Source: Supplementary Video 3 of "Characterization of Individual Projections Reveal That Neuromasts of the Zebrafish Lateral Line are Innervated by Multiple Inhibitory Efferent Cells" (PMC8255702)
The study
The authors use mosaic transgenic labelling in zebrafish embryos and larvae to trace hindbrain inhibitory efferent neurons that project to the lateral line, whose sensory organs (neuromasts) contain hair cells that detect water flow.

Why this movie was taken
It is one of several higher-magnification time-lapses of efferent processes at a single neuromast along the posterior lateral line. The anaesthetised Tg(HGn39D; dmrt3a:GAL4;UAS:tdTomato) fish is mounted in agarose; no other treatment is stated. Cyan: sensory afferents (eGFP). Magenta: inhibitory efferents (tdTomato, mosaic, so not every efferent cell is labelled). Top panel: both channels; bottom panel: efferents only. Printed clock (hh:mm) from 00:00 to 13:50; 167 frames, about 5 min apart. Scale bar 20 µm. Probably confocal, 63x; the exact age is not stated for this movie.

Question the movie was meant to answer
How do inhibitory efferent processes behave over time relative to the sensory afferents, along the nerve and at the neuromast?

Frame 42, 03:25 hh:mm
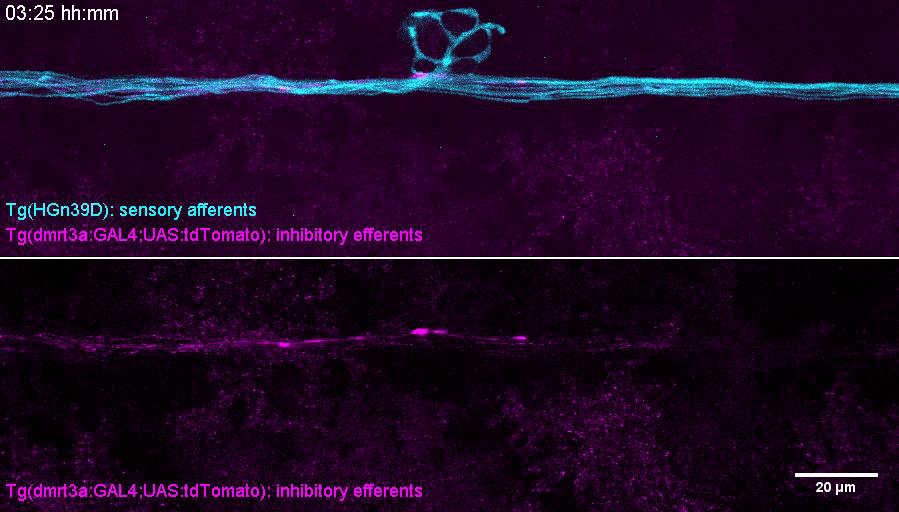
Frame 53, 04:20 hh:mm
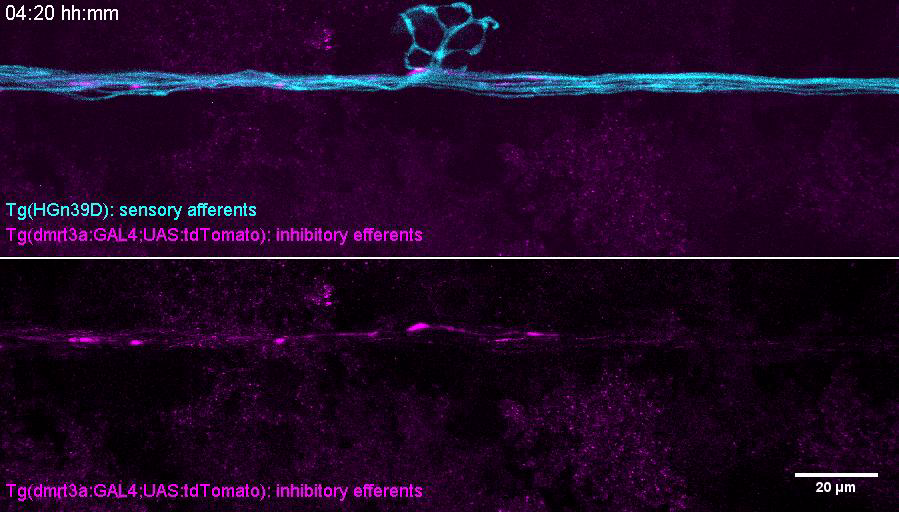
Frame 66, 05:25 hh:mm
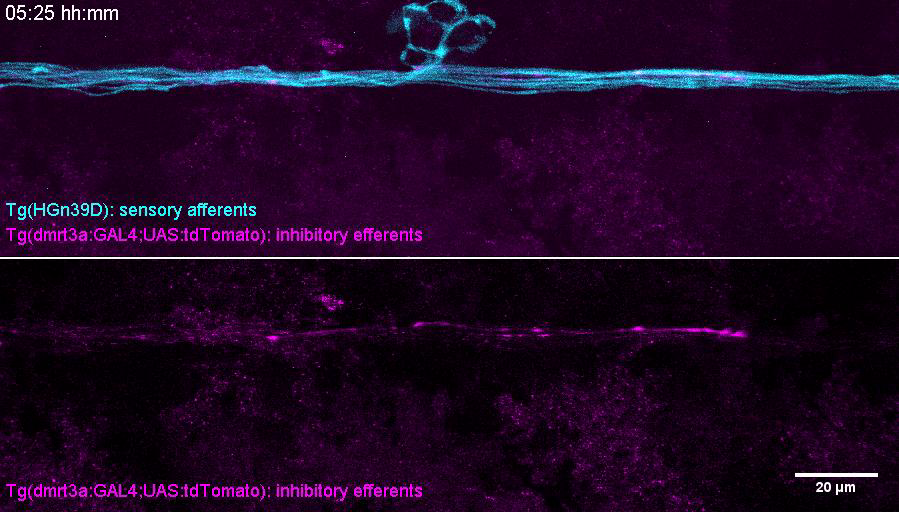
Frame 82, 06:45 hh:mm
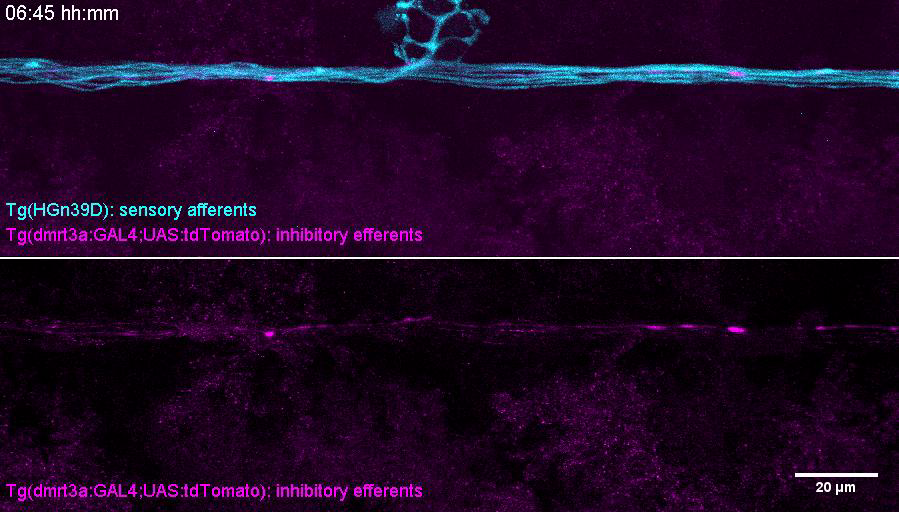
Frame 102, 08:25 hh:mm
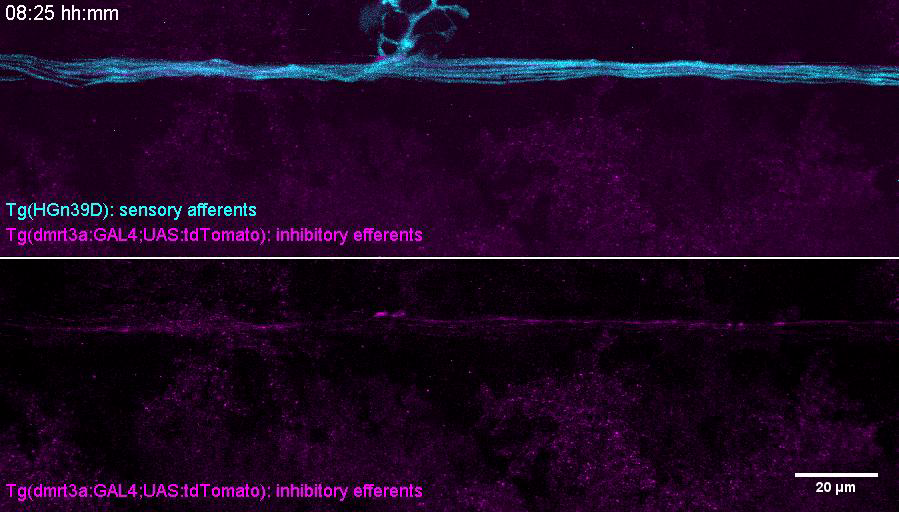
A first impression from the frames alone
The efferent passes the neuromast, leaves a swelling at its foot, and a process enters beside that swelling hours later. Seen: tdTomato signal parks against the lowest afferent loop from about 02:40. The leading tip goes tailward and leaves the field near 06:20. The foot swelling dims, brightens again from about 07:35, and a process climbs the stalk from about 09:00 next to it. Established: axons elsewhere can branch interstitially at sites where their growth cones paused. Inference: the pause may leave a lasting local mark (adhesion, cytoskeleton or stored material) that later becomes the branch site, so path choice and target choice are separated in time. A second efferent turning in at the same place is not excluded.

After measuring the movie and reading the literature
Nerve fibre passes sense organ, branches hours later
In one recording, an inhibitory nerve fibre passes a fish's flow-sensing organ, a thickening stays at the organ's foot, and about six hours later a side process enters the organ a few micrometres away; the source paper already reports this delay and cites this movie, and the two other movies that show a passage have no such gap.

An inhibitory efferent can go on along the lateral line nerve or enter a neuromast. Here, in one neuromast, the two are separated in time. The labelled front reaches the foot about frames 20-29 and a bright swelling stays. A leading process probes 20-35 µm onward, slips back, and leaves from frame 51, exiting near 06:25. The swelling falls from 247 to 95, returns to 191 by frame 101, and is 58 at frame 116. From frame 109 (09:00) a process rises in the stalk, clear by frame 112 (137 against 37.5 +/- 5.2), 3-4 µm from the swelling, which stretches into a rod reaching it. The first reader saw a real sequence.

The interpretation is weaker, and its decisive test, single labelled efferents at many neuromasts, cannot be run here. Measurements against it: 13 other bead tracks in this movie give no branch (0 of 13), though they lie away from any target. Video 4 has long-lived beads off the neuromasts. A silent gap of hours appears in 0 of the 2 other movies that show passage. In Video 2 a fine process appears at frames 48-49 as the tip arrives, before the foot swelling settles. In Video 4 filopodia appear as the tip crosses, without a clear stall. This movie has a brief spur at frames 28-30. The foot swelling was tracked only to frame 74 and may have been replaced near frame 101; it re-brightens at 122 while the stalk is bright, so simple transfer of material is unproven. Early probing with variable consolidation at a fixed exit point fits better than a pause mark.

Did a different axon enter? A bright late follower is unlikely: paths to the foot in frames 65-110 score at most 8.5, against 51-59 for visible fronts, but a dim one could be missed. Two efferents arriving together remains possible, because foot and distal tip are not visibly joined at frames 31-50. I put one branching axon at about 65%, a causal pause mark at about 10%.

The source paper already states the main point: branching at the afferent split, sometimes several hours after the growth cone has passed, citing Videos 2 and 3. Its Figure 5F-I shows Video 2 with a similar swelling, undiscussed. The pause-mark idea is in the title of a 1998 paper I saw only as a citation. What remains new is a descriptive detail from one event.

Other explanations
Origin of the process (alternatives to one branching axon, 65%): (a) two efferents arrive together, one parks and later enters while the other passes, about 25%. For: no visible join at frames 31-50; a second efferent in 2 of 6 of the paper's recordings, though described as later; several efferents per neuromast. Against: a continuous shaft runs through the foot from frame 51. (b) A later efferent turns in, about 8%. Against: path test. For: that test assumes straight, bright fronts, so a dim follower could be missed, and weak scores of 13.8 (frame 60) and 12.7 (frame 50) occur. (e) Bleed-through or a wandering cell, about 2%: stalk red rises while green does not, and stays. Separate questions: (c) the swelling is a generic bead coinciding with the exit point, about 50%. For: 13 other tracks; long-lived beads away from neuromasts in Video 4. Against: longest track, and it deforms toward the stalk. (d) A thin process was already there before frame 109, about 25%. For: spurs at frames 28-30; early fine processes in Videos 2 and 4. Against: flat stalk signal in frames 60-95.

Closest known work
Nearest opened: PMC8255702 (source): same movie, same delay, same branch site. Left over: only the swelling, its brightness course and the lingering tip, in one event. Next opened (passages): PMC3549987, live zebrafish motor axons, where collateral branches are held back until the growth cone finishes navigating; same order, other neuron, no lasting pause mark in passages read. PMC5645936 (passages): collateral branching from shaft filopodia, cultured cortical neurons. Not opened: Szebenyi et al. 1998, J Neurosci, 'Interstitial branches develop from active regions of the axon demarcated by the primary growth cone during pausing behaviors', title seen only in that reference list; the title states the first reader's idea. PMC12848573 (search abstract only): regenerating lateral line axons leave the nerve only at distinct branch points, consistent with a place cue.

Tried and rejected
Phase correlation failed on a library argument and was replaced by normalised correlation. Automatic front detection failed: noisy positions in the main movie and Videos 2 and 4, so front positions, stall and slip-back are by eye from kymographs. The spur measure exceeds earlier values only at frames 28-30; the by-eye spurs at 36-38 were not confirmed by it (38-43, no rise). Second-front path test: negative, sensitive only to bright straight fronts. Bead tracker lost the foot after frame 74. Seven literature searches found no other lateral line efferent growth time-lapse in titles or abstracts.

